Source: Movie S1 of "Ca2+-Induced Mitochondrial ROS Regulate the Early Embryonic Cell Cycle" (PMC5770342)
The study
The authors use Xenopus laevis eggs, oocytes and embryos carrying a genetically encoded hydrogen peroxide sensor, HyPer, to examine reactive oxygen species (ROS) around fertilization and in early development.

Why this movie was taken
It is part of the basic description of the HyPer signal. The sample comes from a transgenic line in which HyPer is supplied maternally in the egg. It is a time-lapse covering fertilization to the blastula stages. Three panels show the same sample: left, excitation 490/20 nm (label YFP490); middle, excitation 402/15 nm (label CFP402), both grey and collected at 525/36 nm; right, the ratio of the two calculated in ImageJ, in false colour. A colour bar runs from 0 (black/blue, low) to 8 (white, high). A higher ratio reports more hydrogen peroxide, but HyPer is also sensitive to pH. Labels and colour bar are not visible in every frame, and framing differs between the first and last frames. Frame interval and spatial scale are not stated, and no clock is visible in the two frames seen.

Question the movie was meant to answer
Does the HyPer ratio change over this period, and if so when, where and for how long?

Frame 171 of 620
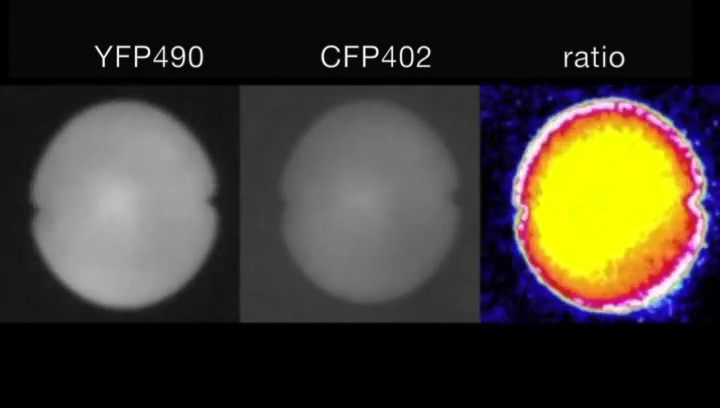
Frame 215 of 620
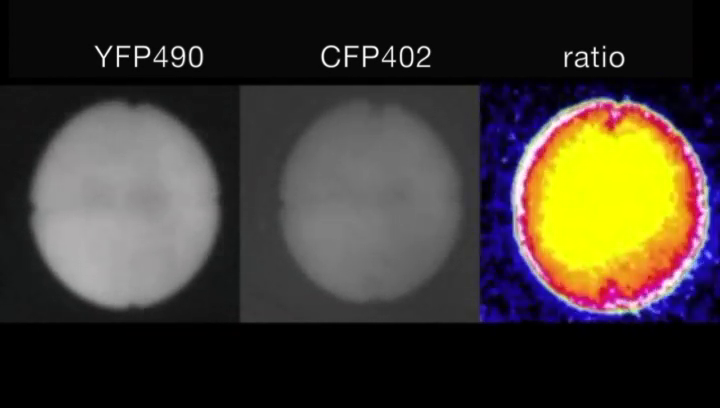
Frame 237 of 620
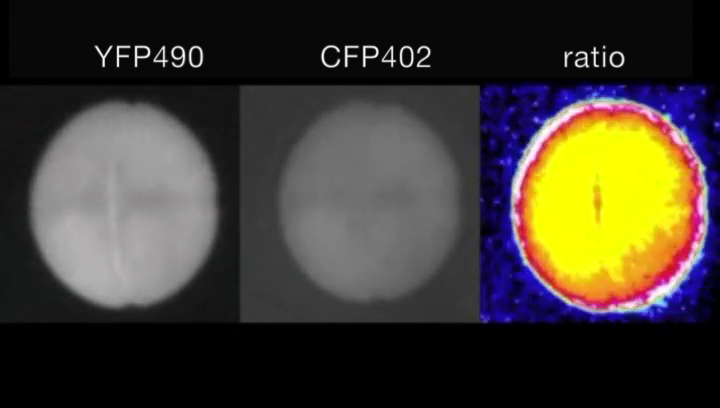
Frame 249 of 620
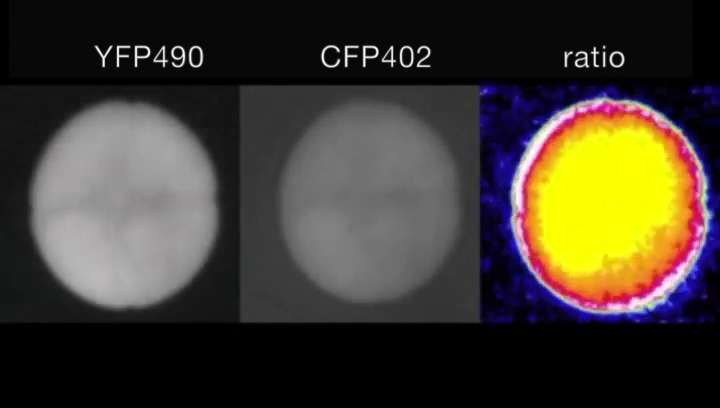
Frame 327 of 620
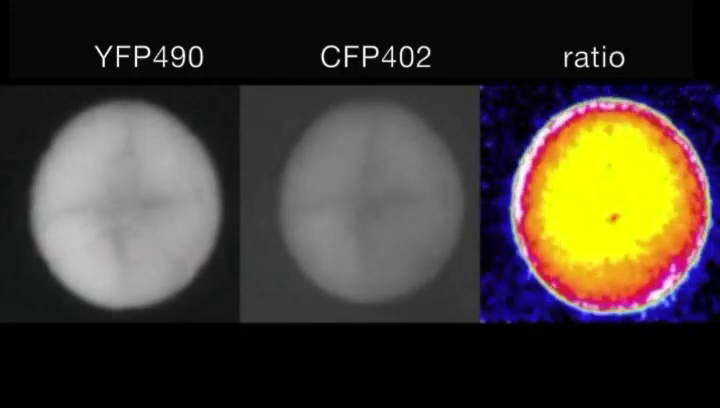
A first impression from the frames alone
HyPer ratio swings once per cell cycle, low near notch onset and high as furrows advance. Seen: the higher-ratio zone spreads and retreats about every 35 frames. It is lowest around the start of marginal notching (about 165, 205, 271) and higher while furrows cross, and the background does not follow consistently. One swing (about 233-267) has no new furrow in view, so furrow shape cannot cause it. Known: early frog embryos have a mitotic oscillator and small cytoplasmic pH cycles. Inference: respiration, peroxide removal or pH is probably tied to the cell-cycle clock. The redox state might feed back on Cdc25 or other thiol-sensitive regulators, but this movie cannot show that.

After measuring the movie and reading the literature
Embryo peroxide signal rises and falls every division
In a dividing frog embryo the reading of a peroxide sensor dips around the start of each division and then recovers; this is real, repeats in two other embryos, and is already the paper's own reported result.

What could not be tested comes first. None of the movies opened has a clock running without furrows, a clean arrested embryo, or a pH-only sensor. So this movie can show a rhythm, not its cause.

The rhythm is there. A frog embryo divides about every half hour in early cleavage, driven by a clock in its cytoplasm. In Movie S1 the HyPer ratio dips seven times between frames 163 and 371, at gaps of 34-36 frames; none of 2000 random traces matched that regularity. The 490 and 402 nm panels move in opposite directions, as the sensor should, and the background does not follow. All three visible notch onsets come 2-12 frames after a dip, and furrows cross near the peaks. The swing 'without a furrow' is very probably the third cleavage, which is equatorial and hidden in this polar view.

Two of two movies made for this purpose, S10 and S11, repeat it, with a 61-frame period, 30.5 min at 30 s. Their interiors swing by 6-7%, no less than the whole embryo. The two embryos in S9, recovering from inhibitors, show no repeated cycle, but that movie is too short and trending to count as a control.

Some results went against a simple reading. The grey panels of S1, taken alone, give the right period but do not clearly beat noise (230 of 2000). The embryo's outline swells and shrinks slightly with the ratio (r = 0.64 and 0.35), and removing that covariation weakens the S1 rhythm. Shape is driven by the same clock, so this cannot separate optics from chemistry; S10 and S11 argue against shape as the main cause. The central face hardly shows the swing in colour.

It is not new. The abstract says ROS oscillate with each division; Fig 7F plots it with cleavage lines at the troughs; the Discussion proposes the Cdc25C feedback the reader suggested. The paper reports that SypHer, the pH-only sensor, does not cycle. Those traces are noisy, with n of 2-4, and could hide a pH cycle of the size I recall for frog embryos, perhaps a third of the swing (inference). Fig 1 describes Movie S1 only as a sustained rise, so S1 adds one more embryo.

In S10 and S11 part of the rim leads the interior by several minutes, probably known mitotic-wave timing.

Verdict: observation confirmed; the cell-cycle link is supported, the cause is untested here; already the central claim of the source paper.

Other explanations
1. pH. For: HyPer is pH sensitive and small pH cycles in cleaving Xenopus are remembered knowledge (searches 17, 26, 28 found no open copy). The paper equates 3.5% SypHer with 0.05 pH unit, so a remembered 0.03 cycle would give about 2%, about a third of a 6% swing (inference). SypHer traces in Fig 7G wander by several percent with n = 2-4 and no periodicity test seen; I could read them only by eye. Fig S3A-E tests SypHer in inhibitor-treated oocytes, not in cycling embryos. Against: authors see no SypHer cycle. Contributes something 0.5; is most of it 0.25.
2. Shape: rounding and furrowing change edge light or thickness. For: in S1 area covaries with ratio and takes away part of the rhythm when regressed out; furrows look locally higher. Shape is itself clock-driven, so regression cannot separate cause from shared timing. Against: outline-scaled annuli keep the rhythm; in S10 and S11 the interior swings at least as much as the whole; one dip-and-rise has no furrow in view. Part of S1 amplitude 0.35; main cause 0.08.
3. Lamp, exposure or background. Against: channels move oppositely and the background does not follow. 0.01.
4. Colour-step or compression artefact. The steps exaggerate the visible border; grey panels agree in phase (r = 0.86) though alone they are not decisive, and S10/S11 repeat it. 0.02 as main cause.

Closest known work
PMC5770342, source paper, opened: same organism, sensor, period and phase, with YFP and SypHer comparisons. Left as new: only that Movie S1, described there as a sustained rise, also carries the rhythm. PMC3921120, opened in passages: first cleavage about 85 min, then every 30 min, clock autonomous; same period, but the passages returned mention no redox or peroxide reading. PMC3681939, not opened (abstract opening only): pH, Ca and mitosis in sea urchin; no peroxide rhythm in the part seen.

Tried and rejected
Central-disc colour level as a readout (one colour step). Grey-panel ratio as stand-alone proof (230 of 2000 surrogates). Background drift. A division-free redox cycle at 231-267: best read as the hidden equatorial third cleavage (inference). Outline concavity as an automatic notch clock: too noisy. S9 as an arrested control. The first S10 core/rim split was invalid because black opening frames left only 3 blocks; redone in a check. S1 phase map too patchy. Literature searches for independent peroxide cycles in embryos returned only the source paper.

